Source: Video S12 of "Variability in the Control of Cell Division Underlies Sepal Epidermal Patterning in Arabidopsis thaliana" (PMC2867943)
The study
The outer epidermis of the Arabidopsis sepal, the green leaf-like outermost floral organ, contains cells ranging from very large to small. The authors combine live imaging, lineage tracking and computational modelling to ask how cell division, endoreduplication (DNA replication without division) and growth relate to this range of sizes.

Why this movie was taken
It follows a developing sepal primordium of lgo-1, a mutant from a screen for altered sepal cell size, for comparison with wild type. Epidermal nuclei (pATML1::H2B-mYFP) are gold and cell walls (propidium iodide) green, in volume renderings of confocal stacks. Dots were added by hand: a cell and all its progeny keep the same colour. White outlines mark daughter nuclei of a division. The caption gives imaging every 6 h for 72 h, but the file has only 9 frames (about 8 distinct), so exact frame times are uncertain. It starts with a younger primordium than the other videos; its 12 h point better matches their start. No clock or scale bar is visible in the two frames seen.

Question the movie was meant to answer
In the lgo-1 sepal epidermis, which cells divide, when and where, and how do lineages and nuclei change as the primordium grows?

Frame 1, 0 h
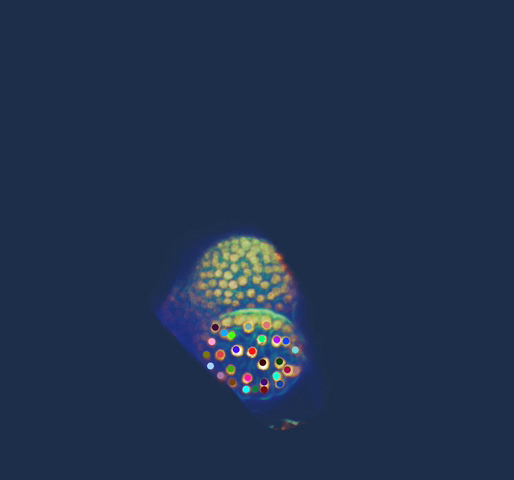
The outer epidermis of a young sepal is a single cell layer whose cells must either divide, making more and smaller cells, or leave mitosis and endoreduplicate, copying DNA without dividing while they keep growing. In wild type, cells that switch early have longest to enlarge and become the giant cells. LGO is known from other work to encode a SIAMESE-family CDK inhibitor that favours this switch, so lgo-1 tests what lineages do when that brake is weakened. The expectation is continued division where a wild-type cell would have stopped. The histone reporter, driven by the epidermal ATML1 promoter, shows both outcomes: division gives two nuclei sharing a lineage label, whereas endoreduplication should give one enlarging nucleus.

The bud is at an early stage. The sepal is a short flap at the base of the floral meristem, which still stands exposed as a dome of small, closely packed epidermal nuclei. About thirty founder cells carry lineage labels, and no daughter pair is outlined yet. Their nuclei look broadly similar in size, though the dots hide much of each one and a few near the middle look brighter. No giant cell is evident, so size differences have probably yet to develop.

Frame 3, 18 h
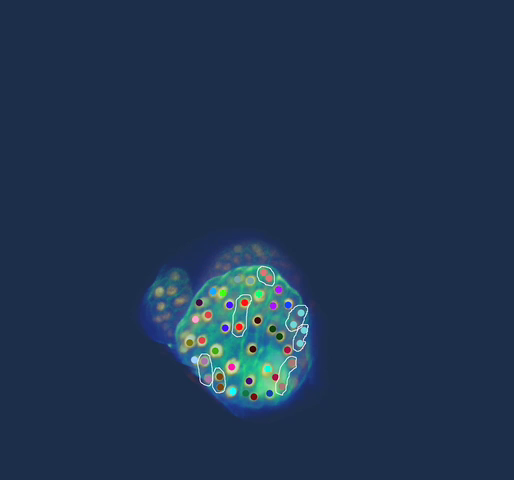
The lgo-1 sepal epidermis is proliferating as the flap grows up over the meristem, which now shows only as a rim of nuclei behind the tip. The 29 labelled founders have become about 44 nuclei in two waves. Eight lineages divided in the first half of the interval, nearly all in the upper and middle flap or at a margin. The seven pairs outlined now came later, and three of them lie near the base, so division seems to have reached the base last. Thirteen lineages have divided in all. One at a lateral margin already has four nuclei, meaning two rounds, whereas sixteen founders have not divided. These cells are clearly not in synchrony. Sisters in the middle often lie apart along the base-to-tip axis, as expected if new walls form across the direction of elongation and growth then separates them. The labelled area has lengthened nearly twofold but widened only about 1.2-fold, though part of that may be the flap turning to face the viewer.

Two undivided cells in the lower half have noticeably large nuclei. They may be endoreduplicating or only in G2 before a late mitosis. A lost brake therefore does not put every cell on the same division schedule.

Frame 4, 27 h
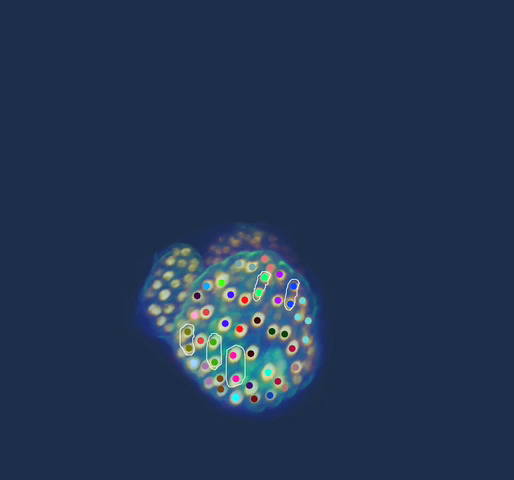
Cells that had lagged are now entering mitosis, while the lineages that divided earlier pause and grow. All five outlined pairs come from founders that were still single at 18 h: two near the tip or upper margin, three in the lower half and at the opposite margin. Labelled nuclei rise only from about 44 to 48, because one basal founder has left the view, and no lineage gains a second round. Every new pair lies roughly base to tip, consistent with new walls crossing the elongating axis.

The two large nuclei now differ. One, in the lower-middle region, has split, so it was probably in G2. Its neighbour toward the opposite side is still single and is among the largest nuclei on the flap. It could be in a long G2 or could have skipped mitosis and begun to endoreduplicate; the split next door shows that a large nucleus alone does not tell these apart. Many other nuclei also look larger, but reporter signal is brighter throughout, including in the adjacent bud, so apparent size is weak evidence.

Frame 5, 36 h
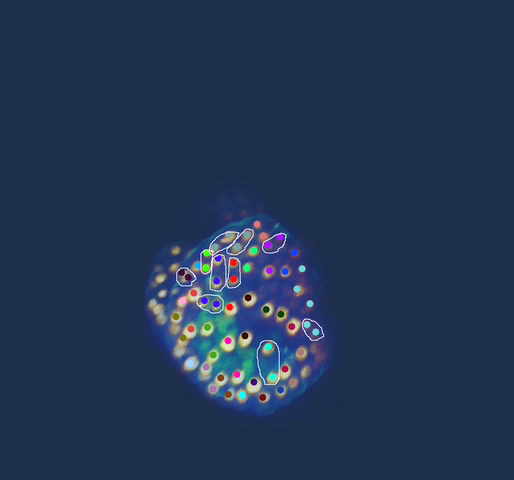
The lgo-1 epidermis has gone through a new burst of mitosis, concentrated toward the tip. Ten outlined divisions raise the labelled nuclei from about 48 to 58, and eight lie in the upper half, where the daughters' nuclei are small and closely spaced. Six are second rounds, in lineages that paused over the last interval. One gives the four-celled margin lineage a fifth nucleus, a third round. Only three are first divisions of founders.

The large nucleus that was still single in the lower half at 27 h has divided into two well-separated daughters, so it was probably in a long G2.

Sisters need not stay in step: one cell of a mid-tip lineage divided while its lower sister stayed single with a larger nucleus. Most lower-half cells are pausing, including an undivided founder with a large nucleus near the base, which may likewise be in G2 or may be endoreduplicating. Most new pairs still lie base to tip, but one sits side by side, so orientation is not fixed.

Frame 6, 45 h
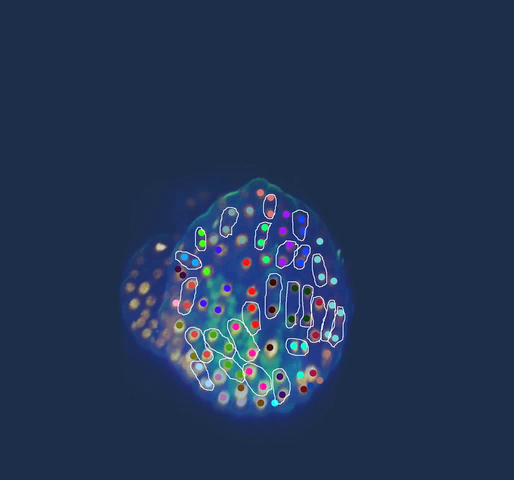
The lgo-1 epidermis has produced its largest mitotic burst so far, now across most of the flap rather than mainly the tip. About 25 outlined divisions raise labelled nuclei from 58 to about 83, so over 40% of the labelled cells divided in this interval. The middle and lower half, mostly paused at 36 h, take a large share. Most cells that divided last time rest, but not all: the far-margin lineage goes from five nuclei to eight, and in at least three other lineages one newly formed daughter has already divided again. Some sisters now divide in the same interval, and the lagging mid-tip sister has caught up.

The large-nucleus founder near the base has divided, so large nuclei here have repeatedly preceded mitosis. The clearest remaining large nucleus lies in the lower middle, in a single cell whose upper sister just divided. It too could be in G2.

Most new pairs run base to tip or obliquely, but two lie side by side. Continued division of large-nucleus cells fits a weakened brake, though only wild type can show the difference.

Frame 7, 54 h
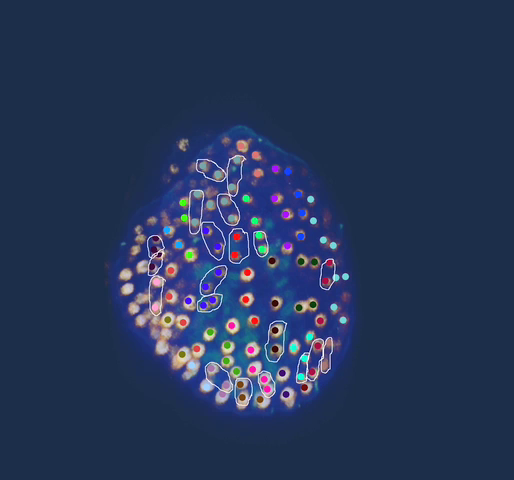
The lgo-1 epidermis keeps proliferating, and mostly the cells that rested at 45 h are now dividing. About 20 outlined divisions take labelled nuclei from roughly 83 to about 100, with three lost from view at the base and margin. They are spread over the labelled area, but two upper-flap lineages lead: one goes from five nuclei to nine, the other from four to seven. Most cells that divided last time are now pausing, including the whole far-margin lineage, still at eight, so cells seem to need a growth interval between mitoses. A few divide again while their sisters rest, so cycle length varies even within a lineage.

The large-nucleus cell in the lower middle has divided too, the fourth conspicuously large nucleus to do so; it was probably in G2. Several undivided mid-flap cells again have large nuclei, but brighter reporter signal makes size a poor guide to ploidy. No giant cell is evident. The flap looks longer, and most pairs still lie base to tip or obliquely, consistent with continued elongation.

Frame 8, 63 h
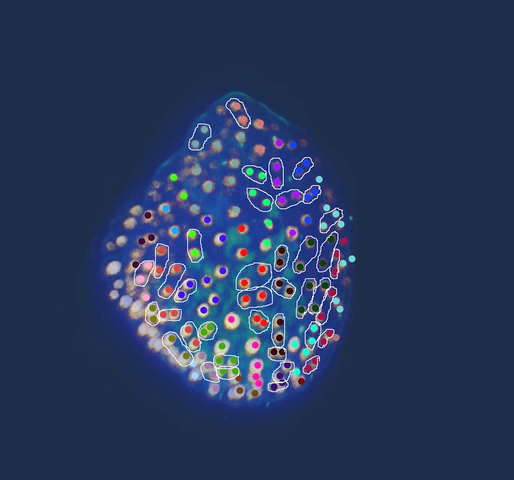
The lgo-1 epidermis has its biggest mitotic burst yet in number, as many cells that rested at 54 h re-enter division. About 40 outlined divisions take labelled nuclei from about 100 to roughly 140; per cell this is 40%, about the same as at 45 h. The burst is weighted toward the base: about half the cells in the lower half divide, against a quarter in the upper half. In three lineages all four cells divide, giving eight each: one toward the far margin, one near the opposite margin and one between them in the middle. The labelled area grows only about 1.2-fold, so the tissue is being cut into smaller cells.

The rest-then-divide pattern holds in part: in one mid-flap lineage the six recent daughters rest while the remaining older cell divides, and the nine-celled tip lineage divides once. It is not strict, because both new daughters of a lower-middle cell divided again, as did both new daughters of a cell low on the far margin.

More pairs now lie side by side, especially in the middle and near the base, probably adding cells across the sepal's width while the flap still lengthens.

One lower-middle lineage stays at five cells, and its two upper cells have the largest labelled nuclei. They may be endoreduplicating, but four earlier large nuclei later divided, so a long G2 remains plausible.

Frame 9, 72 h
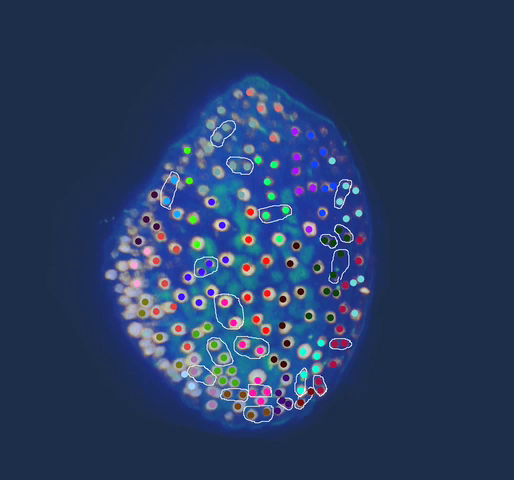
The lgo-1 epidermis is still dividing, but in a smaller burst as most of the cells that divided at 63 h rest and enlarge. About 20 outlined divisions take labelled nuclei from roughly 140 to just under 160. Two thirds lie in the lower half, and per cell the basal third divides about twice as often as the middle or tip. Mid-flap and upper nuclei move apart as the sepal lengthens and widens, so growth there now outpaces division. Many basal pairs lie side by side, adding cells across the width. Near the base, a founder that had stayed single until now divides for the first time, so every founder still in view has divided at least once.

Both large-nucleus cells in the lower-middle lineage have divided; with a third division, the lineage goes from five to eight. Its undivided cell near the base now has the largest labelled nucleus, about 1.7 times the area of typical mid-flap nuclei. This cell and another large-nucleus cell nearer the far margin have both been single since 45 h. Endoreduplication or a long G2 could explain either.

Resting is not obligatory: three of eight new daughters toward the far margin divided again. No giant cell is evident by the end. In a wild-type sepal of the same study (Video S2), several founders stay single and carry nuclei more than twice the area of their small neighbours, so the contrast fits a weakened switch out of mitosis.

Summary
The sepal's outer epidermis grows as a single cell layer in which each cell either divides again or leaves mitosis and endoreduplicates. Known LGO function, as a SIAMESE-family CDK inhibitor (PMC5118908), predicts that lgo-1 weakens the exit from mitosis. The 29 labelled founders at 0 h became about 44 nuclei by 18 h, 48 by 27 h, 58 by 36 h, 83 by 45 h, 100 by 54 h, 140 by 63 h and just under 160 by 72 h. Losses from view make these counts approximate.

Division was asynchronous. Early mitoses began in the upper and middle flap and then reached the base, those at 36 h concentrated toward the tip, and those at 45 h spread over most of the flap. Many cells rested for an interval and then divided. About 40% of labelled cells divided at 45 h and again at 63 h, the second burst being larger in number and weighted toward the base. By 72 h, the basal third divided about twice as often per cell as the rest, while upper and middle nuclei moved apart. Meanwhile the flap rose over the meristem, lengthened and widened. Repeated mitosis thus split the growing area among many cells, and no giant cell was evident.

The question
The movie answers clearly that divisions occur throughout the labelled epidermis, in lineages with unequal timing and output, and persist to 72 h. Every founder that stayed in view divided at least once. The outlined pairs at 36, 45, 54, 63 and 72 h show this best; their exact times are uncertain. It answers only partly what nuclei do. Conspicuously large nuclei at 18, 27, 36, 45 and 63 h later divided, so none proved to be endoreduplicating. Two large single nuclei in the lower flap, undivided since 45 h, remain unresolved at 72 h. In wild type (Video S2 of the same study) several founders stay single and their nuclei become much larger than their neighbours', so the absence of giant cells here fits a weakened exit from mitosis. The two sepals are not exactly stage-matched, and nuclear size is not measured ploidy.

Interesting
1. Cells with large nuclei repeatedly divided later. They probably had a long G2; return to mitosis after endoreduplication is possible but noted as a rare exception in the study's wild-type Video S3. I am confident of the pattern and unsure of the cause. Tracking a G2/M reporter with calibrated DNA content through division would separate these.

2. Founders differ greatly in division timing. One margin lineage had four nuclei by 18 h, whereas one founder near the base was still single at 63 h and first showed a pair at 72 h, without becoming conspicuously large. Slow cycling may therefore be separable from endoreduplication. I am moderately sure, because edge cells are partly hidden. Segmenting cell areas in several sepals, with an S-phase reporter, would test this.

3. Division shifted toward the base as side-by-side pairs became commoner there. A tip-to-base decline in division is known in wild-type sepals and persists in lgo-2 (PMC10680605), so LGO is probably not what sets this gradient. Basal cells may also be adding width under different growth directions. I am fairly sure of the trend and less sure of the cause. Mapping growth directions and new walls would test it, as would local ablation to alter tissue stress.

